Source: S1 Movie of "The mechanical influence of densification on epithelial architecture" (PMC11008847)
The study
The authors combine a computational model of cell shape, seen in side view, with experiments on cultured cells. They ask how cell density, cell-substrate adhesion, cell spreading and cell-cell adhesion contribute to the architecture of an epithelial layer.

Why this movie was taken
It is a live view of cells at low density, used as a reference for how the model treats substrate and cell-cell contacts. MDCK (Madin-Darby canine kidney) epithelial cells were plated sparsely on a fibronectin-coated substrate; no drug or genetic treatment is mentioned. It is a single panel in greyscale, with cells dark on a light background. The caption does not name the stain; the methods say CellMask dye was added for live imaging, on a confocal microscope with a 40x objective, so the dark signal is probably CellMask shown with inverted contrast. One frame every 10 min, 51 frames; no clock is printed. Scale bar (black, bottom left) 50 µm.

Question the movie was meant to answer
How do the shape, edges and movement of sparsely plated cells behave over time, and is there any difference between cells that are alone and cells that touch a neighbour?

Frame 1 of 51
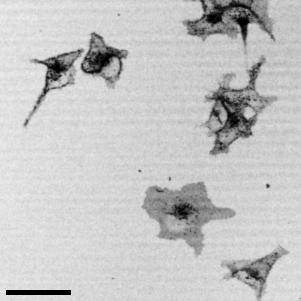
These are MDCK cells, kidney epithelial cells that in a confluent layer hold one another through E-cadherin junctions. Here they are sparse, so the main partner for most of them is fibronectin, which they grip through integrins. In such cells, actin polymerisation pushes out thin lamellipodia while actomyosin pulls the edge inward between adhesions; the balance sets spread area and outline. The movie asks how that balance plays out over time, and whether touching a neighbour changes it.

The cells are already attached and spread, but unequally. One lone cell in the lower middle is a broad, thin sheet about 70 µm across with blunt lobes, suggesting extensive protrusion. Others are angular, with inward-curved edges strung between pointed tips, as expected where tension pulls between anchored points. The left cell of the upper pair trails a thin process some 30 µm long, probably a tail still held by adhesion, though direction of travel needs later frames. That pair is separated by a narrow gap. Cells at the top edge appear joined, and a dense process from them continues as a faint thread to the cluster below, so these two groups already share a thin membrane link. The probable CellMask signal is dense near the cell centres, likely folded or internalised membrane and greater thickness; pale ovals there may be nuclei or other cell interior that excludes dye.

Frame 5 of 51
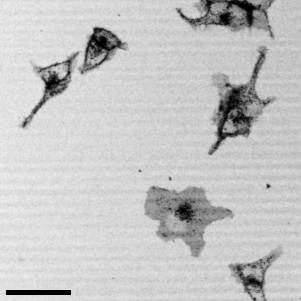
The angular cells are remodelling quickly over 40 min, while the broad lone cell only ripples at its margin and stays put. In the cluster above and beside it, the flanks draw in and the lower lobe narrows to a taper whose tip hardly moves, consistent with actomyosin contraction against a persistent integrin anchor; its upper process lengthens by roughly 7 µm, so protrusion continues. The faint thread that joined this cluster to the top group fades and is no longer detectable, so that thin link was probably a remnant or tether rather than a firm junction.

In the upper pair, the left member's body shifts about 10 µm toward its long process, whose tip holds and broadens slightly. That weakens my trailing-tail reading. The two come very close, perhaps touching, after 10 min, but form no lasting junction.

The pale compartments in both members are divided by dark lines that reorient, so the right member, and perhaps the left, may be a joined doublet rearranging. One pale opening in the cluster, as bright as bare substrate, closes within 20 min, so it was more likely a transient gap than a nucleus.

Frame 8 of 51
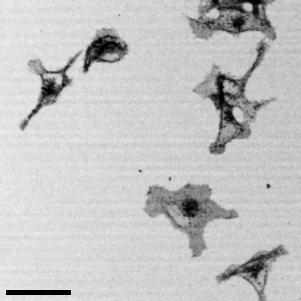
Contraction now reshapes the broad lone cell too, so its calm did not last. Its lower-left lobe stays out for 20 min, then retracts within the final 10, leaving an inward-curved margin between two lobes that hold. A dense line along this margin is probably taut or folded membrane, perhaps backed by an actomyosin arc. The cell centre shifts about 5 µm away from that side. A concave edge therefore does not need a neighbour.

Protrusion continues elsewhere. The cluster spreads a thin, probably lamellipodial fan roughly 15 µm outward, and its lower tip broadens into a foot. The lower-right cell first fills its concave upper edge, then extends sideways.

Openings as bright as bare substrate appear within both groups while the surrounding cells stay connected. Contacts may be parting under tension, or moving edges may be enclosing bays.

In the pair, the right member compacts and then protrudes at the top; a narrow gap persists.

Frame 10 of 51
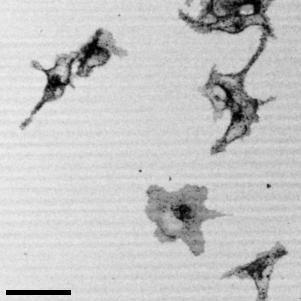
Lone and neighbouring cells now show different uses of protrusion. The broad lone cell reverses its recent retraction: within 10 min a thin sheet, probably lamellipodial, refills the hollow lower-left margin, so adhesion there was lost only briefly. Its opposite lobe then thins to a spike in the second 10 min, as if contracting around one last anchor, and the dense centre moves about 7 µm toward the refilled side. This looks like a polarity switch, though net migration is not yet established.

The cluster's long upper process reaches the top group within 10 min and looks continuous with it by 20 min. The group's lower edge now arches toward this contact, which suggests shared tension; E-cadherin may be engaging, but a membrane dye cannot tell a junction from overlap. The cluster's opening shrinks, then closes, so it was transient.

In the upper pair, the right member shifts about 8 µm toward its partner and they appear to touch, while it fans out a protrusion on its far side. Whether this contact lasts remains open.

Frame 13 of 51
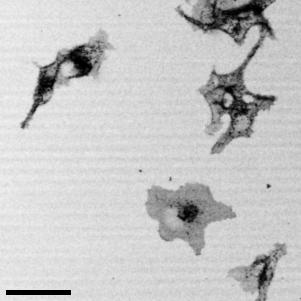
The upper pair now holds a contact: the gap closes within 10 min, and a shared dense boundary persists through the next 20. That is long enough for E-cadherin to engage, though the membrane signal cannot show it. The right member keeps its thin fan on the side away from its partner, while the left member's free side process withers to a thread. Contact may suppress protrusion locally, but the fan predates it, and a small pale sheet now appears beside the contact.

The broad lone cell refills its spike into a wide lobe within 20 min without losing the tip, probably by lamellipodial spreading between held adhesions. Its dense centre drifts about 4 µm back toward that lobe, so my polarity switch did not persist. The lower-right cell similarly broadens its side point into a fan.

The cluster keeps its bridge to the top group, extends a foot, thickens its side process and reopens two bright holes. Neighbours therefore do not stop protrusion; connected cells stay drawn out between anchors.

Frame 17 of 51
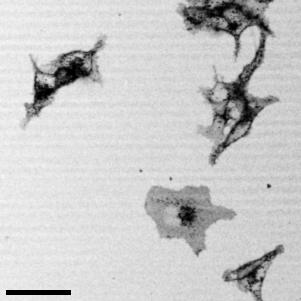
The touching pair keeps its contact: the shared boundary stays dense over 40 min, making stable E-cadherin adhesion more plausible. A bright patch beside it darkens within 20-30 min, but tall cell interior can look as pale as a gap, so this need not be the contact tightening. The right member's fan meanwhile narrows to a stalk beside a taut, inward-curved edge, probably actomyosin pulling between surviving anchors. But the lower-right cell, with no visible neighbour, also collapses its fan into a straight, dense edge between two tips, so contact need not be the cause. The left member's withered process also flares briefly, thins, then thickens again, so my hint of lasting suppression there weakens.

The cluster's bridge thickens while its lower tip advances about 9 µm. Its foot closes a bay into a small hole, so enclosure explains at least this opening. The top group spreads a sheet from its thin side process and extends a spike roughly 12 µm.

The broad lone cell largely keeps its outline and position; puncta extending from its centre into one lobe may be endocytosed membrane.

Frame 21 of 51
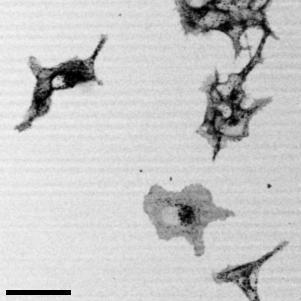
Cells in the cluster now rearrange within their contacts instead of separating. The bridge to the top group thins to roughly half its former width, while a rounded, puncta-rich compartment at its base enlarges inside the cluster within 30 min. Probably the bridging cell is pulling its body in and leaving an anchored tether. A second, much finer thread now also spans from the top group to this bridge, visible from 20 min on. The tapered lower cell likewise seems to draw its bulk inward, then spreads a broad, straight-edged face sideways, leaving its tip held by a thin stalk. A fan beside the side process comes and goes within 20 min, leaving a concave notch.

The touching pair bends but stays joined. During the last 20 min a bright, dense-rimmed opening containing puncta appears beside the contact. It could be pale interior of the right member's body or a small gap under tension; its brightness alone cannot tell.

The broad lone cell deepens several margin notches, then partly refills them, with its dense centre nearly fixed. The lower-right cell extends one tip about 7 µm and thins its opposite arm. Edge cycling thus persists alone; internal rearrangement distinguishes the cluster.

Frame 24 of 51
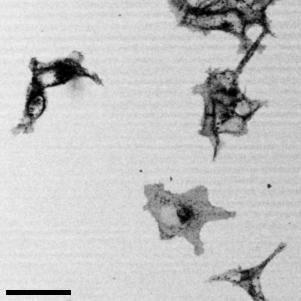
Tension now wins along most free edges while anchored tips stay put. The right member of the pair loses its stalk: it thins after 20 min and is gone by 30, leaving a small pale sheet at its base. Its other spike keeps its tip fixed as the body draws back about 8 µm, so the spike lengthens by being left behind, not by growing. The opening beside the contact widens from about 9 to 13 µm with membrane on all sides. The bodies stay joined, so it may be pale cell interior stretched with the bending pair, or a gap still closed by adhesion at both ends. The oval, dark-rimmed compartment emerging in the left member could be a nucleus or a vacuole.

The cluster's bridge straightens, as expected under pull from both ends. The top group's process reaches it, apparently enclosing a bay, while another bay closes beside the cluster's side process.

The broad lone cell also becomes star-shaped, its margins hollowing between held tips without net travel. Concave edges are thus shared; enclosed openings need neighbouring membranes.

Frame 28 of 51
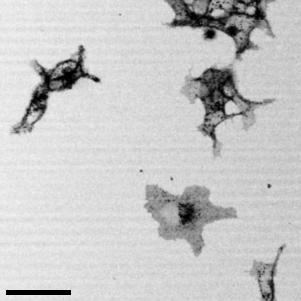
Adhesion fails at some anchors this time, so tension produces retraction rather than just stretched shapes. The cluster's bridge shifts onto the top group's lower process, then thins until only a faint, short thread spans the space between them. The link is therefore almost lost but not broken. The bay it enclosed reopens as a notch. The cluster's broad lower face collapses into a thin strand bordering an enlarged hole, while a pale, probably lamellipodial sheet spreads from its opposite flank.

The lower-right cell, with no visible neighbour, withdraws its side arm about 30 µm, mostly in the first 30 min, while its upper tip stays fixed. Release thus needs no contact.

The touching pair stays joined, and its opening darkens and gains puncta within 20 min, which fits cell body better than a parting contact. The right member now shows two compartments sharing a dense line, supporting a doublet. The left member's oval lengthens with its cell and grows paler; a nucleus or other dye-free interior in a tall cell would look like this, so both remain possible.

The broad lone cell rounds its lobes without travelling.

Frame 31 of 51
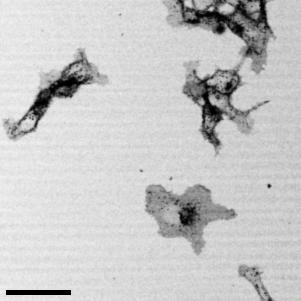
Long-held anchors now give way while new sheets spread elsewhere, with or without a neighbour. The lower-right cell's upper arm thins to a beaded thread by 20 min and is gone by 30, about 20 µm lost, while its opposite corner advances about 9 µm; adhesion loss and lamellipodial growth probably combine to repolarise it. The touching pair straightens; its right member turns spikes into pale sheets, one beside the contact, and the left member's far tip gains roughly 9 µm. Contact therefore does not silence nearby edges.

In the cluster, the strand bordering the hole thins and then disappears as the bodies close up. The lower cell's dense body fills its pale foot in the last 10 min, the tip barely moving, as if pulling itself toward that anchor. The faint thread to the top group persists throughout and becomes denser by the end, so a strand only a few micrometres wide can survive while both sides move. Beside it, the top group spreads a sheet.

The broad lone cell only ripples.

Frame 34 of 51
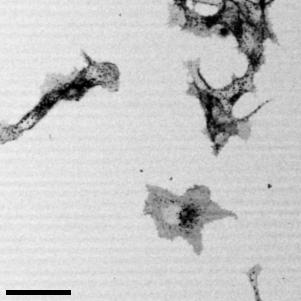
The cluster turns its faint tether into a broad, cell-filled connection to the top group. Within 10 min the rounded, puncta-rich compartment at its base flattens and spreads toward the group, whose pale sheet condenses around the contact. By 30 min the neck is about 10-15 µm wide and carries puncta, so the compartment was probably the bridging cell's body, spreading back along a retained anchor. A dense, arched margin runs along it, suggesting shared actomyosin tension. Below, the tapered cell's bulk reaches its tip by 20 min, then spreads sideways to meet the neighbouring foot; the darker patch there may be overlapping membranes.

The touching pair stays joined while both ends extend outward, the right member with a rounded front advancing about 8 µm. This fits polarity away from contact, but a sheet beside the contact persists.

The lower-right cell withdraws its recently advanced corner and thins, so its repolarisation did not hold. The broad lone cell sharpens its lobes without travelling.

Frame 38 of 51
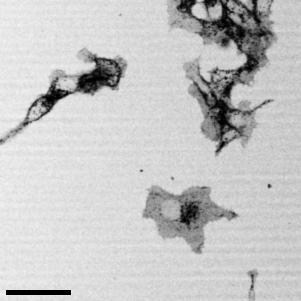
The cluster is consolidating as connected cells pull together while its outer edges still protrude. The bridging cell's puncta-rich body fills more of the bay, and its arched upper margin becomes a straight, dense edge, as expected of taut actomyosin between anchors. The top group spreads a pale sheet along the bridge, so the broad connection has now lasted over 40 min. After 20 min the lower cell abruptly pushes a rounded, probably lamellipodial sheet about 15 µm from its flank, while its tip narrows to a spike. The dark overlap patch fades by 40 min, leaving dense lines that converge like cell boundaries; junction formation is plausible but unproven.

The touching pair loses most of its sheet beside the contact by 20 min, and a bright, dense-rimmed compartment grows there from inside the dark body. It resembles the pale oval in the left member, so it is more likely cell interior, perhaps a nucleus, than a gap. The left member's far foot collapses to a cable; the right member's front nearly stalls.

The broad lone cell stays put. A round, roughly 14 µm pale area persists beside its dense centre, fitting a nucleus. The lower-right cell's upper process thins to a stalk.

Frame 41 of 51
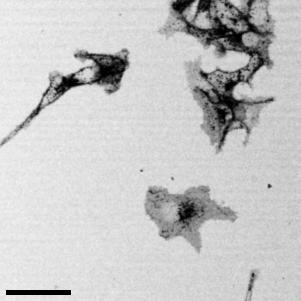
The touching pair is now moving toward its right member while staying joined. Over 30 min the dense body of the left member travels about 15 µm that way and that of the right member about 11 µm, while the left member's long process thins and stretches behind, so it now does act as a trailing tail. The right member's outer front barely advances, so the pair compacts against it, probably through actomyosin pulling across the contact. The pale compartment between the bodies travels with them and still holds puncta, which supports cell interior rather than an opening over bare substrate.

In the cluster, the bridge persists with a re-curved, dense upper margin, again suggesting tension. The lower cell's right-hand sheet first thins, then within the last 10 min hollows into an arch between two held tips. Meanwhile its opposite flank spreads down to the tapered tip and fills with puncta, suggesting cell body is following the sheet.

The broad lone cell narrows its side point, then rebroadens it, and hollows its lower margin without travelling. Edge cycling remains common to both; body displacement is clearer in the joined pair here.

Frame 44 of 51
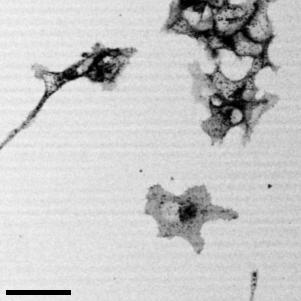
The touching pair stops travelling and instead contracts around its contact. The dense centres of its two members close from about 34 to 27 µm apart: the right member's dense body shifts roughly 6 µm back, while the left member's body and tail junction swing mostly sideways, the junction by about 12 µm, only partly toward the partner. The right member's spike over the contact shortens to a knob, even as its opposite tip extends. The left member also pushes a pale lobe about 15 µm outward, leaving a taut arc to the tail, so contact has not set one polarity.

The cluster keeps its bridge, whose upper margin sags deeper. At its other shoulder the bridging cell raises a short point that appears to meet a dense, rounded body on the top group's edge during the last 20 min, dividing the bay. The lower cell retracts its tip and flank, probably as anchors release, and sheet refills the arch's upper side. Two bright openings form among its dense strands, either gaps or pale cell interior. Top-group cells show rounder outlines with dense boundaries, consistent with tighter packing.

The broad lone cell remodels its lobes without travelling, and the lower-right cell's stalk thins behind a held tip.

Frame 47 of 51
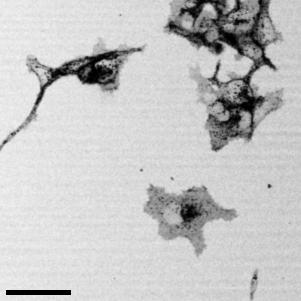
The bridging cell is gathering its body back into the cluster while staying tethered to the top group. Its neck thins from roughly 8 to 4 µm, and the puncta-rich body rounds up under a dense rim, as if cortical tension now exceeds spreading. On its other shoulder, the point that met the top group parts from it by 20 min, so that contact was brief and weak; the point then lengthens to a thin spike of about 14 µm, mostly in the last 10 min, still separated by a narrow gap. Below, the two bright openings darken and gain internal texture, making membrane-covered compartments likelier than lasting gaps. A sheet fills much of the arch between the lower feet within 20 min.

The touching pair stays joined and draws into a straight, dense cable ending in a tip that advances about 7 µm, while the right member's body shifts slightly back. A pale sheet sprouts beside the contact.

The broad lone cell cycles its lobes without travelling. The lower-right cell's stalk stays continuous to where it leaves view, so its held tip is still connected to a cell body beyond.

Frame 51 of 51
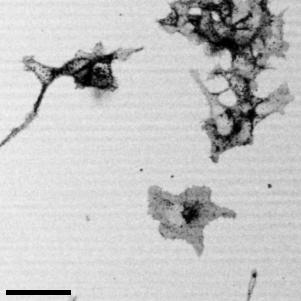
The bridging cell abruptly spreads instead of rounding up, so the gathering I described was a passing phase. Within 10 min its thin neck becomes a puncta-rich column over 20 µm wide; the opening below the top group then closes over 20-30 min. The column later narrows to about 15 µm but stays connected, making firm adhesion plausible. Beside it, the lengthened spike reaches the top group again through a faint thread for 20-30 min, then loses that link. Similar tethers in sparse mammary carcinoma cells are E-cadherin-dependent, and cells can leave and return along them (PMC5862898); whether these MDCK threads work that way is a guess. The flank sheet thins to a strut around growing bright gaps, while the lower tip advances about 9 µm.

The touching pair stays joined; its cable fans into a sheet behind a held tip. The broad lone cell reshapes its lobes without travelling. The lower-right stalk still runs out of view.

Over the movie, edge cycling and concave margins occurred with or without neighbours. Contacts added bridges, thin tethers, enclosed gaps and coupled body movements, though few cells support the comparison.

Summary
MDCK cells on fibronectin set their shape by balancing protrusion, probably lamellipodial, against actomyosin contraction between integrin anchors. Held tips give angular, inward-curved outlines, while released anchors give abrupt retraction. The broad lone cell, about 70 µm wide, cycled its margin for 500 min yet kept its area (2,100-2,400 µm²), lobes and position almost unchanged. The lower-right cell, with no visible neighbour, lost arms at about 240-300 min, and only a stalk, continuing out of view, remained from about 340 min. The upper pair met at about 90-120 min and stayed joined to the end; its bodies travelled together by 11-15 µm at about 370-400 min, then contracted around the contact. The lower cluster began with a faint thread to the top group, lost it by 40 min and reached the group with a thick process at about 80-90 min. That link thinned to a thread at 270-300 min without breaking, became a broad neck by 330 min and ended as a continuous chain at 500 min. Lasting links fit E-cadherin adhesion, but the probable CellMask signal shows membrane, not junction proteins or forces.

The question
The movie answers this partly. Edges protrude, hollow and retract within 10-30 min in cells with and without neighbours, so concave margins do not require contact (frames 8, 17, 24). What contact adds is persistent links, thin tethers, enclosed openings and coupled body movement (frames 13, 34, 41, 51). Bright openings inside cell groups need care, because tall cell interiors can look as pale as bare substrate. Contact did not consistently silence nearby protrusion or set polarity (frames 31, 44). Only the broad cell is securely alone throughout; the lower-right cell runs out of view and was as mobile as the connected cells. Its contrast with the broad cell shows that individual variation could be mistaken for a contact effect. Faster or slower migration due to contact cannot be established.

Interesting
1. The broad cell's lobes and tips return to the same sites for 500 min: every later outline overlaps the first by about 80-90%, and its centre ends about 2 µm from its start. Long-lived adhesions may store its outline, although a senescent or damaged cell could look similar. The persistence is clear, the cause uncertain. Paxillin imaging with a viability or senescence marker would test it.

2. In that cell, a pale area, probably the nucleus, turned by roughly 60° around the dense, puncta-rich centre during the first 150 min, then stayed within about 20° of one direction, always some 14 µm away. The cell may settle into an internal polarity axis without migrating. I am moderately sure of the arrangement but not of the organelles. Nuclear, Golgi and centrosome markers would identify them.

3. The bridging cell thinned to a tether, then its body apparently spread back along it (frames 28-34, 47-51), and finer threads came and went elsewhere (frames 1-2, 19-21, 48-50). In sparse mammary carcinoma cells, E-cadherin-dependent tethers let cells depart and return (PMC5862898), so these may preserve a route for rebuilding contacts. I am moderately sure of the sequence, less so that one cell did it. Mosaic cell labels with E-cadherin-GFP, and laser cutting the tether, would test this.

